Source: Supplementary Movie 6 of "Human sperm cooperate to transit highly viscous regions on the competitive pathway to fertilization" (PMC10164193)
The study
The authors load human semen against media of higher viscosity in a small microfluidic channel (5 mm long, 1 mm wide, 100 µm high), to imitate viscosity contrasts in the female reproductive tract, and examine how sperm swim and whether and how they interact.

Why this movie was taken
Most experiments used media thickened with polyvinylpyrrolidone (PVP). This movie belongs to a control set using a chemically different thickener, 1% methylcellulose, with a nominal viscosity of 100 cP. Methylcellulose is shear-thinning, whereas the PVP medium is described as having constant viscosity. The sperm entered the medium from seminal fluid. It is a single grayscale view with no colour marker. The paper's general assay used 37 °C incubation for 20 min and a 20× objective; whether this sample was frozen donor or fresh patient semen is not stated. No clock or scale bar is visible in the two frames supplied, and the frame interval and playback speed are not given.

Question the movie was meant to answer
How do human sperm move, individually and relative to one another, in a viscous medium that is not made with PVP?

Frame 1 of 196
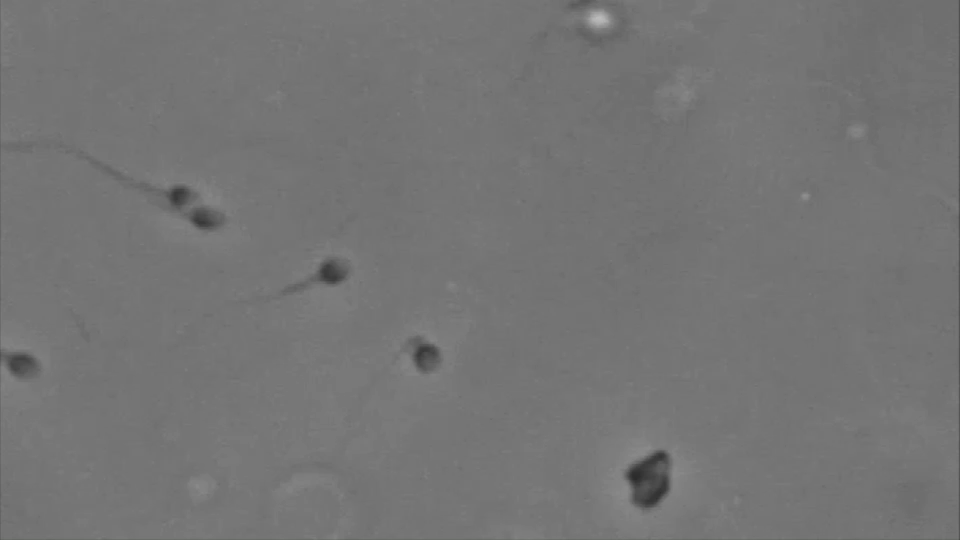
Human sperm have entered a methylcellulose medium from seminal fluid, and the question is whether thick surroundings make them swim alone or together. Each cell carries its DNA in a compact head, with a mitochondria-packed midpiece and a long flagellum behind. Dynein motors, burning ATP, slide the flagellum's microtubules to create travelling bends. At this scale inertia is negligible, so viscous drag sets both thrust and resistance; in other work, sperm in viscous or shear-thinning fluids beat with low amplitude, bend most near the tail tip and yaw little (PMC10063217). Methylcellulose thins under shear, so a beating flagellum may locally meet less than the nominal 100 cP.

Two sperm already lie close together, their heads staggered and pointing the same way. Just behind the rear head a second, paler band runs back from the front head and merges with the rear sperm's tail, most simply the front sperm's own midpiece; beyond that the flagella look like one gently curved line. Contact, adhesion, flow coupling or a chance crossing could all explain this; one frame cannot show whether they beat together. A nearby sperm is separate, its proximal tail fairly straight, as expected under heavy viscous load. Another has a small lobe at its neck, perhaps a sharply bent midpiece or retained cytoplasm, which might impair its swimming. A fifth sperm lies at the edge of view. Swimming itself cannot yet be judged.

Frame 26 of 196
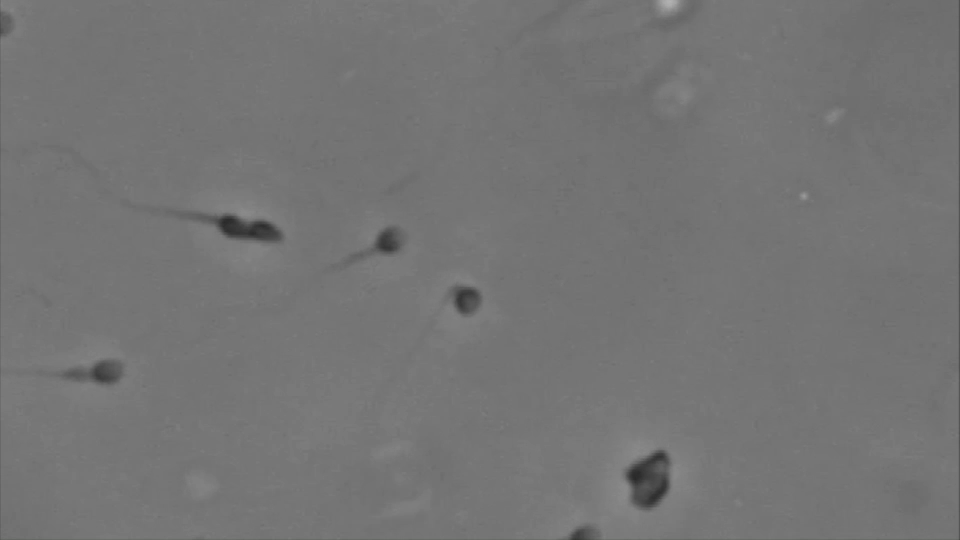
The sperm are swimming, and the close pair travels as a unit. Both heads advance by nearly the same distance with almost unchanged spacing, while their axis turns until one head lies nearly behind the other. That weakens the chance-crossing explanation, but does not separate adhesion from flow coupling. In the first few frames the front sperm's midpiece still shows as a separate band beside the rear head, so the two appear to have separate necks, but farther back the tails merge and hide whether the beats are synchronised. The pair covers slightly less ground than the nearest single and the lobed sperm, and about a quarter less than the one entering from the edge, so pairing brings no visible speed gain here.

The single sperm beside the pair and the one entering from the edge each turn from a broad, pale head to a narrow, dark one and back, most simply explained by a flattened head rolling about its long axis. The pair's heads also become narrower and darker, perhaps through a similar roll. Stationary debris and the cells' differing headings favour self-propulsion over bulk flow.

The sperm with the neck lobe keeps pace, its head staying broad, so the earlier suggestion of impaired swimming finds no support; its tail leaves from the lobe's side, favouring a sharply bent neck.

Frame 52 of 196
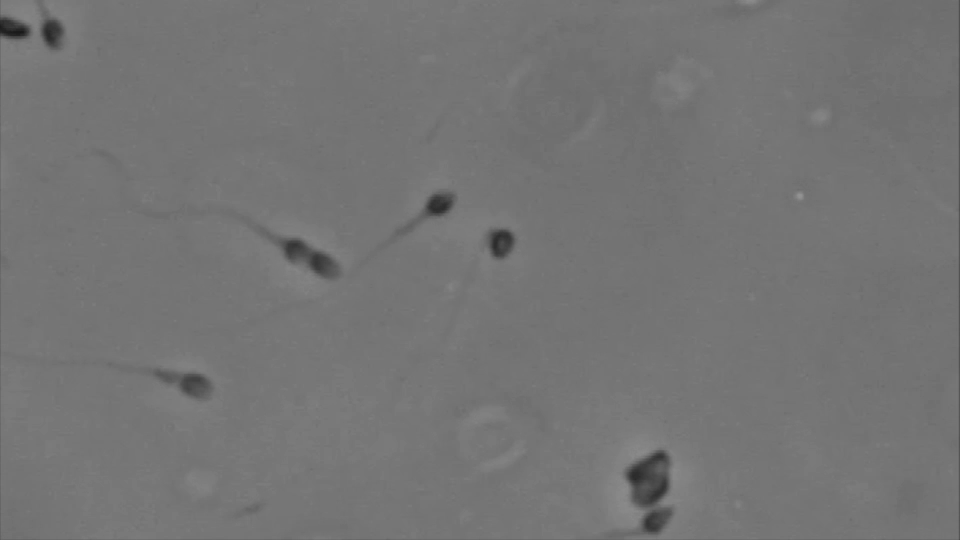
The pair is still moving as one mechanical unit, and now its two heads roll together. Both start narrow and dark, broaden and pale at the same time, then narrow again, keeping their spacing as their shared heading swings. The nearest single is narrowest while the pair is broad, so a focus change across the field does not explain this. Shared rolling strengthens the case for tight coupling, though adhesion and close hydrodynamic coupling both remain possible.

As the heads broaden, the front sperm's midpiece shows beside the rear head and joins the tail line behind it, now on the opposite side from the start of the movie. A pair turned half over as one body would look like this, and two separate necks fit two sperm better than one cell with two heads. Farther back the flagella bend as one line, nearly straight behind the heads and strongly curved beyond, which fits a beat displaced toward the tail tip by drag, probably with the two flagella nearly in step. The pair's speed now falls within the singles' range, so its earlier lag was not consistent.

The pair is turning toward the nearest single's flagellum, while that cell and the lobed sperm converge. Two more sperm have come close at the far edge at different headings, with no sign yet of pairing.

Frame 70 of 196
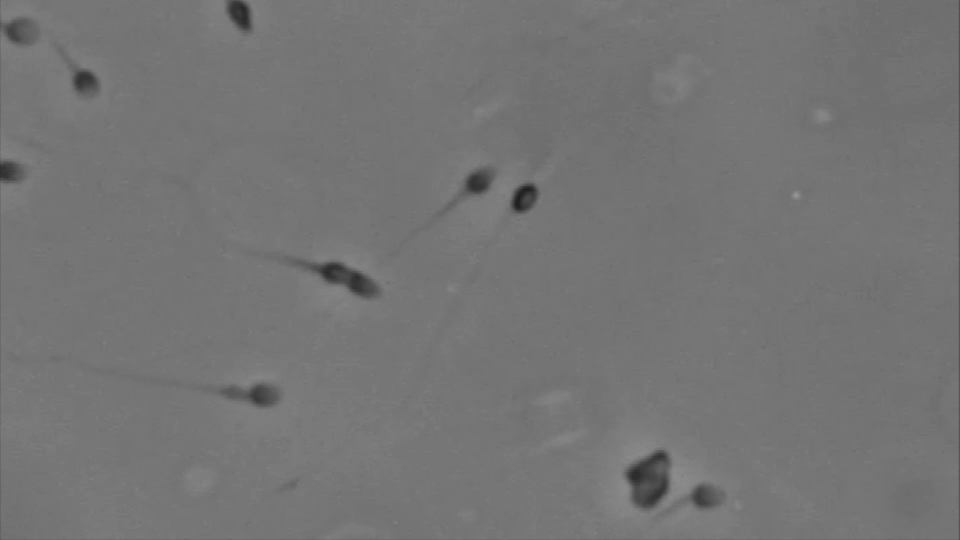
The pair stays coupled: its two heads keep their tandem spacing, and their shared axis rocks slightly as the single tail line swings from side to side. This is the expected yaw reaction to the beat, with the heads rocking as one body. Its steady turn has stopped. The heads also stay narrow while the nearest single and the sperm below the pair each pass through broad and narrow views, so the shared roll is probably slower or intermittent.

The pair matches the nearest single's speed, but the sperm below goes clearly faster, so pairing still gives no visible gain. The pair also crosses behind the nearest single, near where its faint distal flagellum lay, without either cell visibly being captured. Proximity alone is apparently not enough to join cells.

The nearest single and the lobed sperm keep converging, cutting their head separation by about a third as their headings become more parallel. They are not yet touching, so a glancing crossing remains possible. The lobe is now hidden, perhaps by a roll, arguing against a fixed sideways neck.

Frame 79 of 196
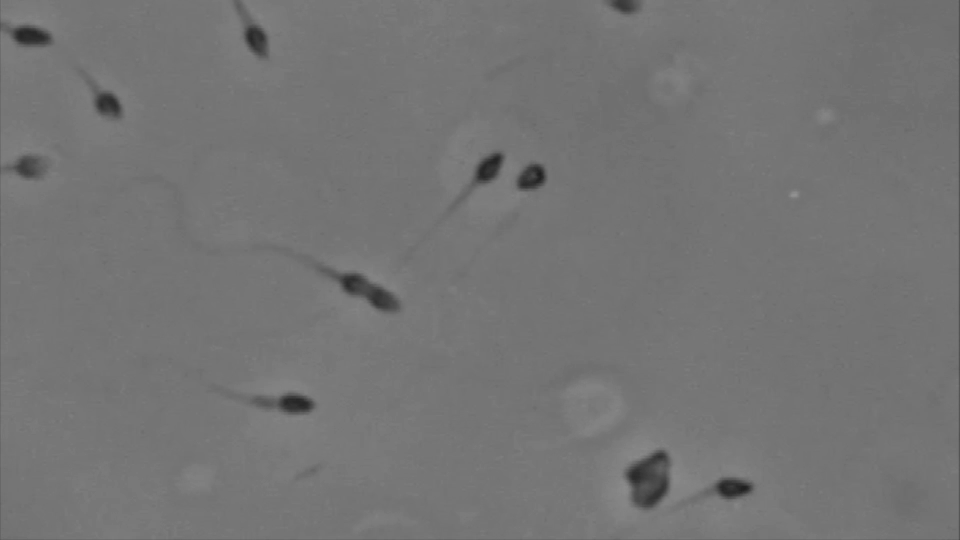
The paired sperm are now being driven by what looks like one travelling wave. Their proximal flagella stay fairly straight while a large S-shaped bend forms farther back, consistent with drag pushing the beat toward the tail tip. No second tail separates from that line as its shape changes, which strengthens the case for nearly in-phase beating, although tails overlapping in projection could look similar. The two heads rock together with the swing, keeping their tandem spacing.

The nearest single and the lobed sperm are still closing, but only slightly, and now swim side by side on similar headings. Their tails remain distinct, and the single's head narrows while its neighbour's stays broad and ring-like. They are therefore close without sharing the roll that marked the pair as coupled.

The pair now outpaces the nearest single, while the sperm below remains clearly faster. Differences between individual cells probably outweigh any speed effect of pairing here.

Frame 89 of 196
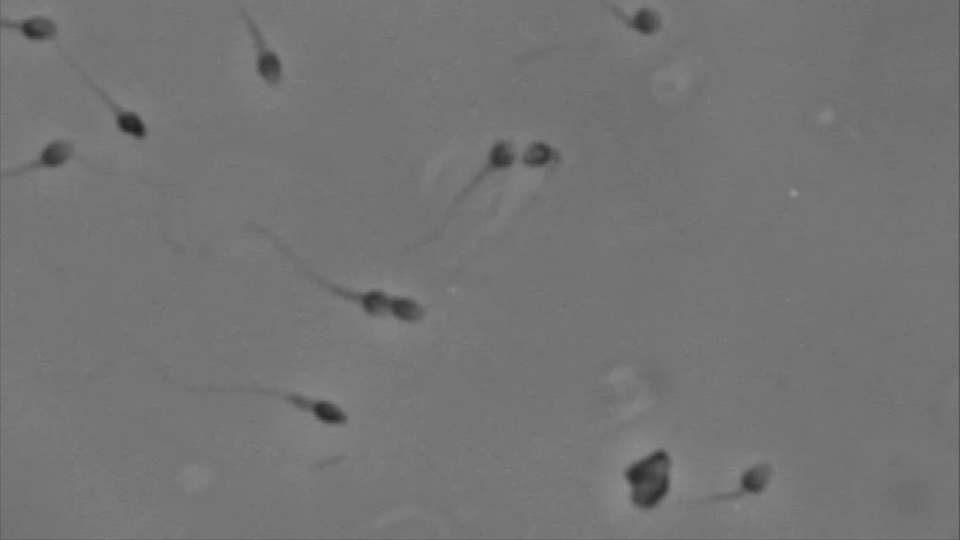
The pair's heads rock in step with the beat behind them. Their shared axis swings to a flatter angle, returns close to its starting angle, then flattens again, while the visible proximal tail line repeats a similar change of curve. About one full cycle fits in this interval. A passive body reacting to a periodic flagellar torque would move this way, and the unchanged tandem spacing shows that the coupling survives it. This still cannot tell one dominant beat from two synchronised ones.

The nearest single and the lobed sperm draw closer, mainly because the lobed cell moves faster and pulls level. The single's head changes from narrow and dark to broad and pale, a roll its neighbour does not clearly copy, and their tails stay apart, so they are close but not visibly locked.

The lobe reappears beside the head, with the tail running back from it. This corrects my earlier doubt: a fixed, sharply bent neck carried around by rolling could hide and return.

The sperm below remains faster than the pair.

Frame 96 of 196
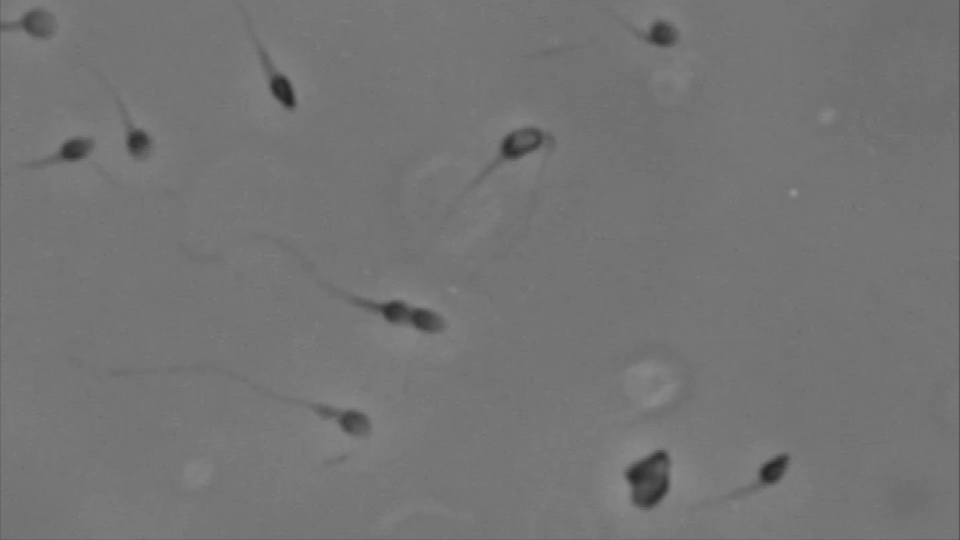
The nearest single and the lobed sperm have now met: their separate heads come together until they share one outline. The single advances slowly along its heading, while the lobed cell's head swings sideways and back across that path, so its folded neck probably brings them together as much as forward swimming does. One tail still leaves the rear of the joined outline and another curves back from the lobe at the opposite end, so the flagella have not aligned as the established pair's have. The heads may be touching or crossing at different depths, since the channel is deeper than a head is wide; whether they stay together as they move will help tell these apart.

The original pair keeps its tandem spacing through another rocking cycle of similar length, supporting a beat-driven yaw. The sperm below rolls from narrow to broad and still outpaces it. At the far edge, two singles draw closer on crossing headings, without contact.

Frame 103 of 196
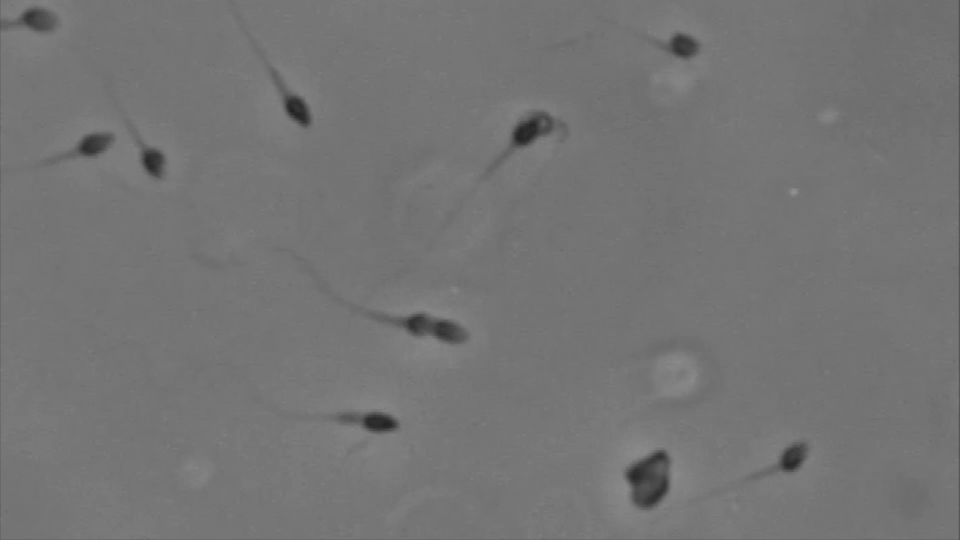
The single and the lobed sperm stay together after meeting and advance a short way as a cluster, which makes a brief crossing less likely. Their joined outline now resolves into two overlapping heads: a narrow, dark one behind and a ring-like one ahead, with the lobe still at the front. The rear head darkens and narrows without its partner doing the same, so they probably do not roll as one body. The tail trailing back from the lobe has become hard to follow, which could mean a change of focus or alignment with the other flagellum. Contact is plausible, but synchronised beating is not shown.

The established pair keeps its tandem spacing while its head axis steepens and flattens again as the tail bend changes, though coarse sampling of the beat makes its true frequency uncertain.

The sperm below rolls from broad to narrow and now only matches the pair's progress, so its earlier speed advantage was not constant. The two singles at the far edge remain separate, with almost unchanged head spacing.

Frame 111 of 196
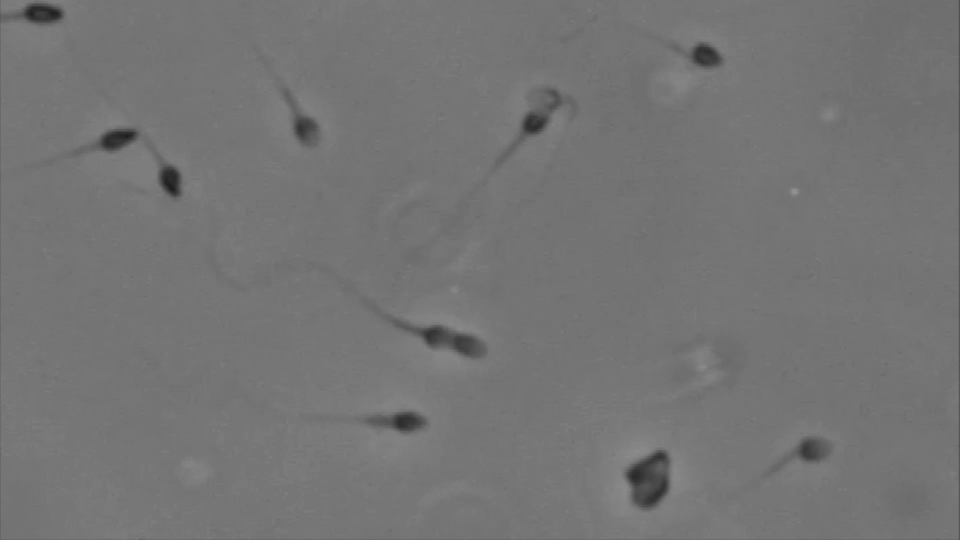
The established pair drives itself with a bend that can now be followed along its flagella. The bend starts just behind the heads and moves steadily toward the tail tip, while the head axis steepens and then flattens, still in tandem. This is the travelling wave expected of dynein-driven sliding, with drag converting backward bend motion into forward thrust. No second tail separates. The line breaks briefly mid-length, probably where the flagella leave focus, so a small offset between the two could still be hidden.

The single and the lobed sperm remain together, but their junction is loose: the ring-like head pivots around the front of the narrow one and overlaps it less. That suggests contact at the heads without the rigid alignment of the established pair.

At the far edge, one sperm's head reaches the proximal flagellum of its neighbour as their paths cross. This may be contact or a difference in depth, and lasting attachment remains untested. The sperm below again travels slightly farther than the pair.

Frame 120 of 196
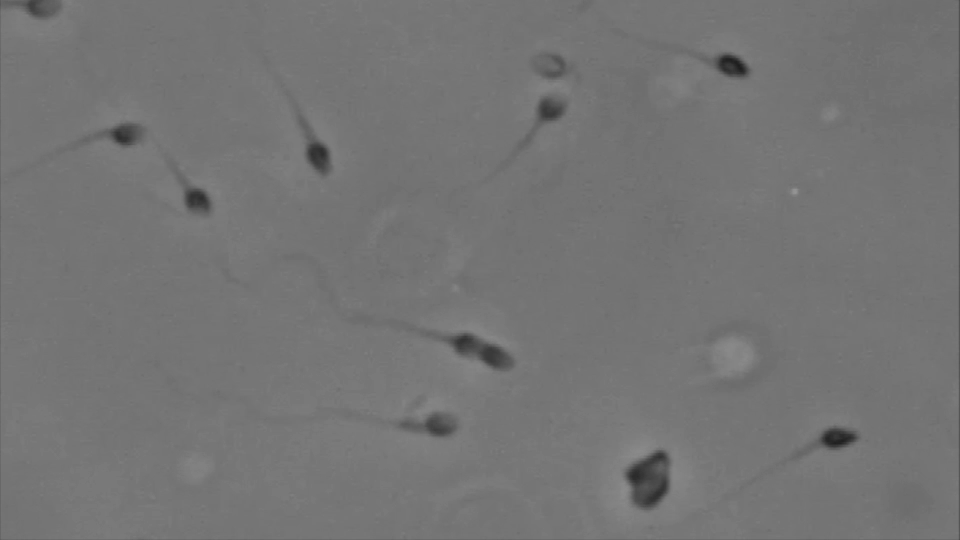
The single and the lobed sperm come apart, so their meeting was transient. The ring-like lobed head slides off the narrow one, and a widening gap opens as the lobed cell moves ahead faster. I leaned too far towards lasting contact earlier: weak adhesion that gave way, or passage at a different depth, both fit better. At the far edge, too, the sperm that crossed its neighbour's path is left behind as the neighbour swims on. Neither encounter produced a locked pair, so attachment probably needs more than proximity, perhaps aligned headings or sticky surfaces.

The established pair holds its tandem spacing while its bend runs tailward and nearly repeats its starting shape after about eight frames, only about four distinct images because many frames repeat. It advances less than one head length per wave, as expected when drag makes each beat costly, and still no second tail separates.

The sperm below nearly matches the pair's progress. A short rod, about a head length long, emerges from beneath its neck on the side toward the pair. The rod had been travelling along its own axis from behind, so it is crossing under this sperm rather than being attached to it; it is probably a motile bacterium or the in-focus part of another sperm.

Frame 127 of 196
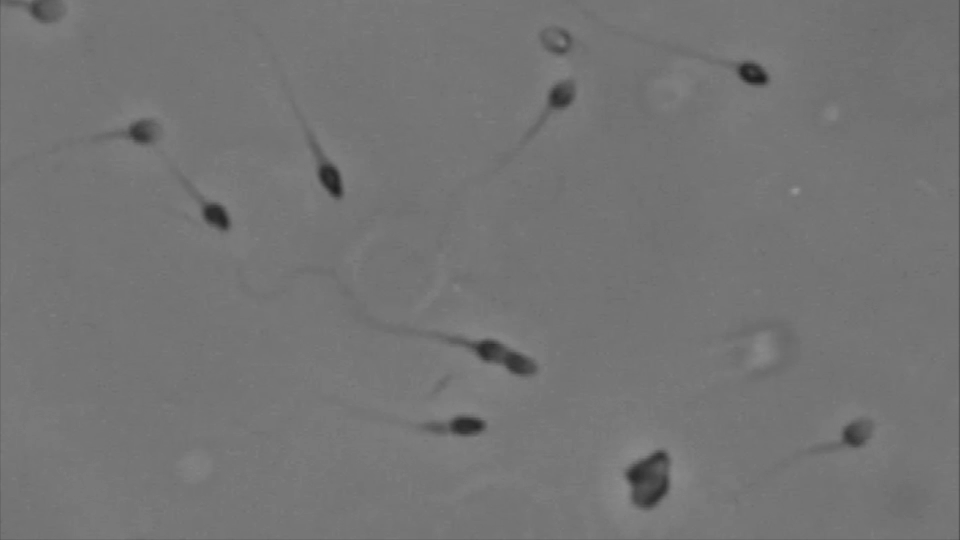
The established pair completes another beat as a unit: a bend travels tailward and the flagella nearly regain their starting shape after about seven frames, while the heads flatten, then steepen, still in tandem. The faint tip now joins the rest as one continuous S-shaped line, so the earlier break was probably loss of focus. That supports closely matched beating, but does not exclude two overlapping tails.

The single and the lobed sperm keep separating, with no sign of a lasting link. At the far edge, the trailing sperm's head still lies beside its neighbour's tail, but the gap between their heads widens as the neighbour swims faster.

The sperm below the pair rolls from broad to narrow while one farther ahead does the opposite, so singles roll independently. The short rod that passed beneath it now lies more than a head length to the side, still advancing along its own axis at much the same pace but on a different heading, toward the pair. It therefore moves independently of that sperm.

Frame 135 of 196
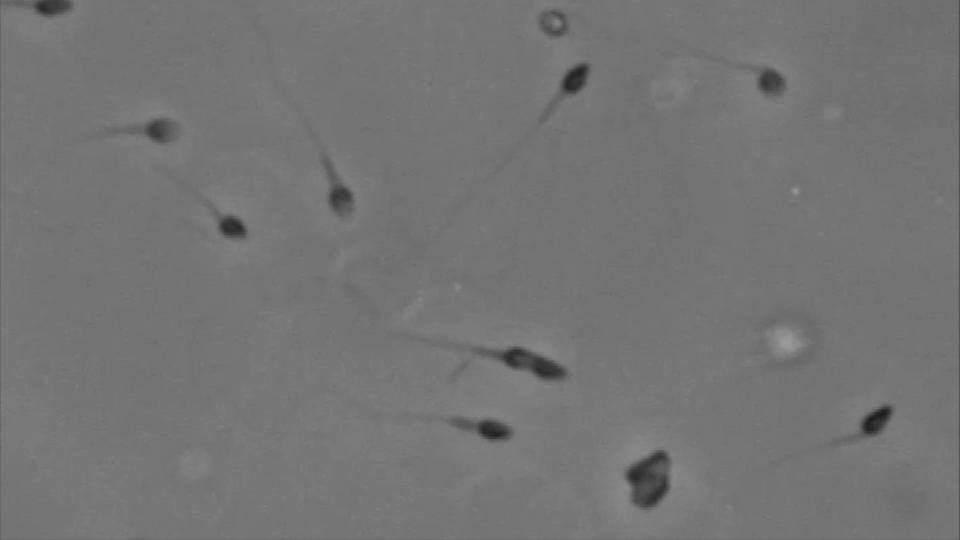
The established pair completes another beat with its tandem grip intact. A bend forms just behind the heads, runs tailward, and after about eight frames leaves the proximal flagella nearly straight again, while the head axis steepens, flattens and recovers. Repetition at a similar period supports one sustained rhythm, although the distal tail fades again and could hide an offset between two flagella. Each beat still gains less than a head length, and the sperm below covers nearly the same ground.

The short rod keeps moving along its own axis and closes on the pair's flagella from the side, falling a little behind the lower sperm because it heads across that cell's path line. Its steady, axis-aligned progress fits a motile body better than debris carried in the swimmers' flow.

Several singles roll between broad and narrow views out of step with one another. That is a difference in phase; the direction of roll cannot be read from one focal plane. At the far edge, the two crossing sperm move farther apart, so again proximity has not produced a lasting pair.

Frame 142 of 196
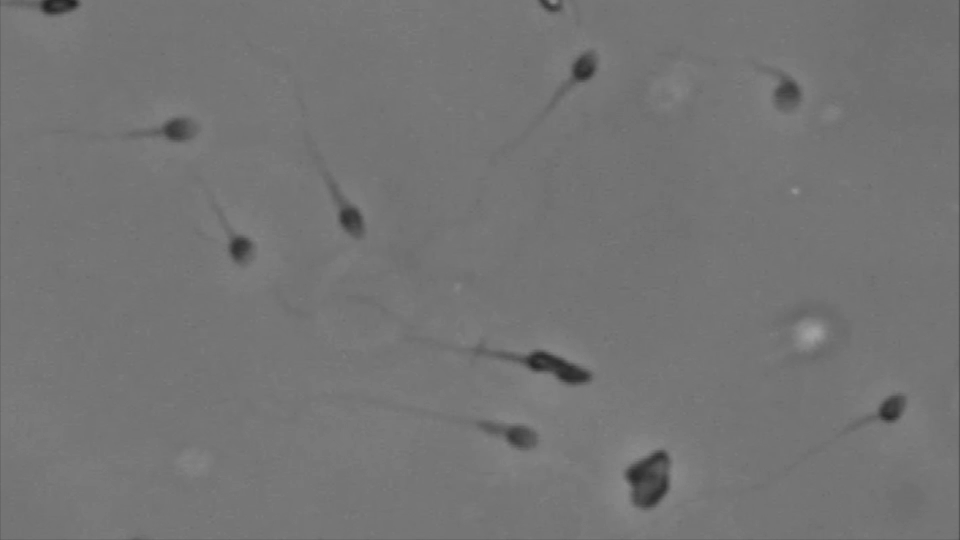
The established pair goes through another beat locked together: a bend rises behind the heads, moves down the flagella and leaves the proximal part nearly straight again after about seven frames. The heads advance by less than one head length in tandem. Viscous drag probably still suppresses bending near the heads, although a single sperm on the far side curves its neck region sharply as its head turns, so that stiffness is not universal.

The short rod meets the pair's flagella and comes to lie across them. It has kept moving along its own axis at about a sperm's pace, so it is probably swimming over or under the tails rather than snagging on them. A motile bacterium or part of another flagellum would both fit. The beat shows no obvious disruption.

The sperm below rolls from narrow to broad and travels about as far as the pair, so cooperation still brings no clear speed gain. Other singles turn and roll independently, and no new pair forms.

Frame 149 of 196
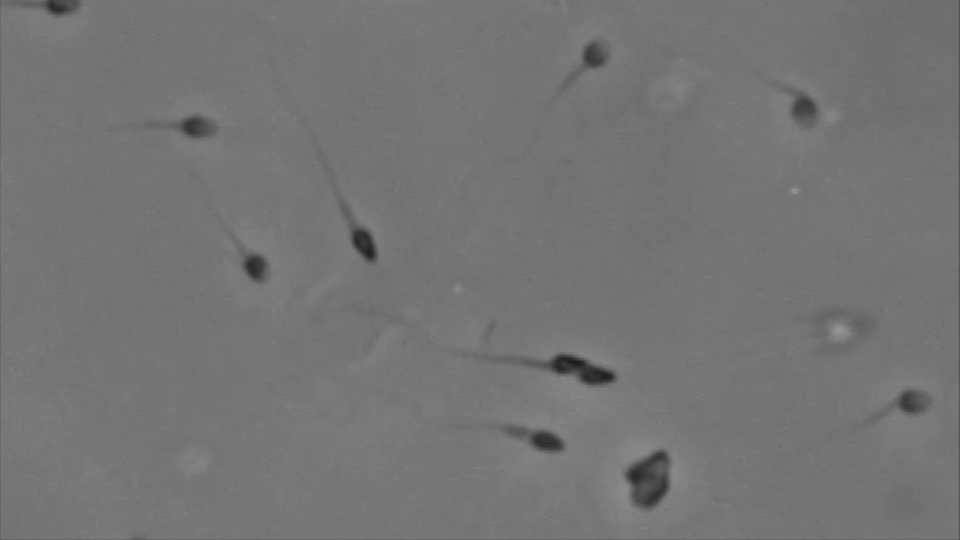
The established pair completes another beat as a unit. A bend arches behind the heads, runs tailward and leaves the proximal flagella nearly straight again after about seven frames, while the heads gain less than one head length. Their outlines, nearly fused before, now separate into two with a visible step between them. The spacing barely changes, so this is probably a small shared roll or slight pivot at a lasting junction, not release. The pale strands flanking the tail tips belong to a blurred ring that has drifted steadily toward this spot from the far side, probably an out-of-focus sperm head at another depth, so they say nothing about whether the two tips diverge.

The short rod clears the pair's flagella and lies on their far side, still advancing along its own axis. It crossed without being captured or visibly disturbing the beat, so it was passing, not snagged.

The sperm below and the single behind both roll from broad to narrow and cover about the pair's distance, while a far-side single broadens. Pairing still brings no clear speed gain.

